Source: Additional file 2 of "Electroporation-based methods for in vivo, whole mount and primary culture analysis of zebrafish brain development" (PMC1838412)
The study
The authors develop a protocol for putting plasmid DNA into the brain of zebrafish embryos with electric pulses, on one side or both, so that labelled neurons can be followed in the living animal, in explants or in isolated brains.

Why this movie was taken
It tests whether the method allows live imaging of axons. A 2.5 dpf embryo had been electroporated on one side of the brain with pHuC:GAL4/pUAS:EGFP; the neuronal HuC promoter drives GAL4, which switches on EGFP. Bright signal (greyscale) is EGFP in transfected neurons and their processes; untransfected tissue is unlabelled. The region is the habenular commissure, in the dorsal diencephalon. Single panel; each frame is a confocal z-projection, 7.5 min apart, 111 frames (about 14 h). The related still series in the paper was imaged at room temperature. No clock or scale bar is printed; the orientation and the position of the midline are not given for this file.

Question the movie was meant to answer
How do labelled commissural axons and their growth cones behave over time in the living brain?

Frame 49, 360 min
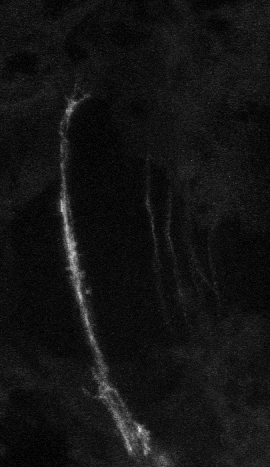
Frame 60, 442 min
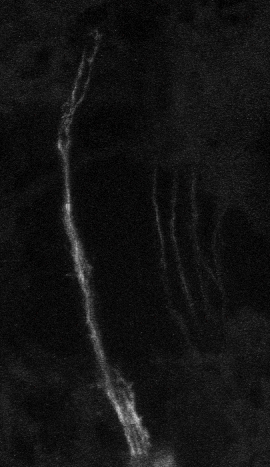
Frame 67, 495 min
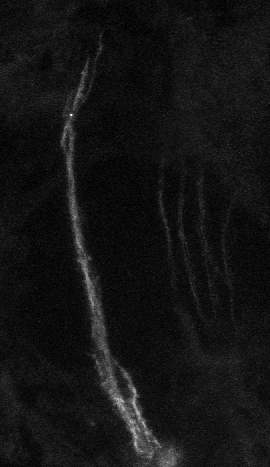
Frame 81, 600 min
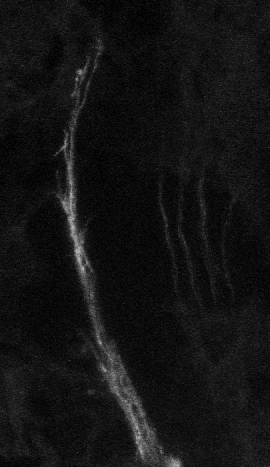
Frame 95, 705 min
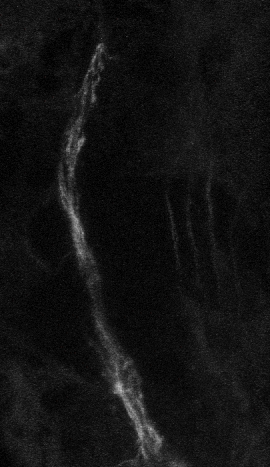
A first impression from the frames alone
One spot near the base repeatedly sends out long side processes in the same direction. A side process is present here at about 278-375 min; further ones appear on the same side at 465, 682, 728, 772 and 795 min. Those at 682 and 795 min are long, leave a similar place and slant back toward the base in similar fashion, although the first was mostly gone by 705 min. The notes treat these as separate failed probes. Recurrence at one site suggests a stable feature: an unlabelled crossing tract, a local attractant, or one axon repeatedly branching.

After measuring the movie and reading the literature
Side processes last longer at one bundle spot
In one zebrafish embryo, four of 24 side-process episodes on one side of a growing nerve bundle came from the same spot and lasted unusually long before retracting, but the spot did not start more of them than chance would give and they did not all point the same way.

The claim that this spot sends out processes unusually often does not hold. From frame 38 on, 4 of 24 left-side events come from it, no more than scattered origins would give (p=0.86). Nor do they share a direction: the early one points toward the midline, the last two slant back to the base, a swing of about 65 degrees.

What remains is real and narrower. A bundle of labelled axons crosses the habenular commissure of one embryo while later axons join from below. At y 384-397 side processes grow, shorten and vanish over consecutive frames, in frames 40-53, 61-62, 89-98 and 105-110. Three of these four are the longest-lasting left-side events from frame 38 on: 12, 8 and 7 detected frames, against 1-4 for the 20 others. Weighted by duration the clustering exceeds chance in 14 of 16 settings, including most restricted to the basal part of the bundle; two settings miss (p=0.08 and 0.13). The site was picked after being seen, so these p values are optimistic. The longest process, at frame 91, spans about 17-18 um by the Fig 2c bar (inference). Shorter-lived recurrences occur elsewhere, including the right side at y 412-416.

Why processes last here is untested. Bundle brightness steps up just below the spot, as if many axons end or leave the imaged depth there. The step is at 386-390 early, nearer the midline in mid-movie and at 380-384 late, and left processes roughly follow it. But only 1 of 2 measures supports this: rho 0.61, permutation p=0.019, n=11 with the step taken from the right part of the bundle; rho 0.03 with the other. I favour protrusions of gathering follower axons (about 50%). One axon re-extending from a bright node best fits frames 91-98 and is the main rival (about 25%). A landmark is possible, but changing directions and no stabilised branch argue against an unlabelled tract. A z-projection with unresolved axons cannot separate these; single-axon labelling, z-stacks and a counterstain would.

All four figures and the other movie were opened. The paper does not discuss this, and its 11:45 still matches frame 90, just before the longest process. The other movie is static, so repetition is untestable. Nearest known are transient shaft protrusions up to 15 um on wild-type zebrafish motor axons (PMC3549987). New here is only a spot of longer persistence on a commissural bundle, in one animal.

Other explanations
1. One axon re-branching at an intrinsic site (about 25%). For: frames 91-98 withdraw to a bright node (205 against 105 and 132 nearby at frame 93) and re-extend from it. Against: 27 frames (over 3 h) separate the second and third events, new axons join in between, identity is lost.
2. External landmark: unlabelled tract, attractant or tissue boundary (about 15%). For: same place to about 10 px and same side, long persistence. Against: direction swings about 65 degrees, one process hooks back (frame 97), none stabilises, no second tract seen. Untested without a counterstain.
3. Chance (about 10%). For: event counts are not clustered, 4 of 24, p=0.86, and the site was chosen after seeing it. Against: duration-weighted tests, 14 of 16 below 0.05.
4. Imaging artefact: largely excluded; processes change gradually over consecutive frames.

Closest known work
Nearest: PMC3549987 (opened). Wild-type zebrafish motor axons, filmed live, make shaft protrusions up to 15 um that last under 90 min, 91% under 30 min, while the growth cone is still navigating. Same: long, transient shaft protrusions in vivo. Left as new: a commissural bundle, and one spot where they last longer, in one embryo.
PMC5563073 (opened): Xenopus retinal axons; RNA granules dock where protrusions emerge; re-emergence at the same site was 'rarely observed', repeated partial retraction and extension was common. Differs: terminal arbor, shorter times.
PMC2278142 (opened): zebrafish nucMLF growth cones stray, retract and redirect; no branches in uninjected embryos. Differs: single growth cones, no bundle site.
PMC3098884 (opened): mouse mammillary tract collaterals sprout at one point dependent on nearby cells. Differs: stable collaterals.
PMC2666075 (opened): review of habenular wiring; no such dynamics in the passages read.

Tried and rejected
More initiations at the spot than by chance: rejected, 4 of 24, p=0.86. A common direction: rejected. Site unique on the bundle: rejected. Duration clustering with 6-frame gap and 8 px cut-off: not significant (0.08, 0.13). Step-versus-process correlation by the 'inside' measure: none. Right-side clustering: not significant in most settings (one at p=0.04). Background registration too poor for more than a drift bound. The detector breaks up or misses faint processes (none at frame 46 or 95) but finds the visible long ones at frames 44, 91, 97 and 107. Literature: searches 28 and 29 did not return the pausing growth-cone branching paper or the authors' habenular innervation paper, so those stay unread leads.

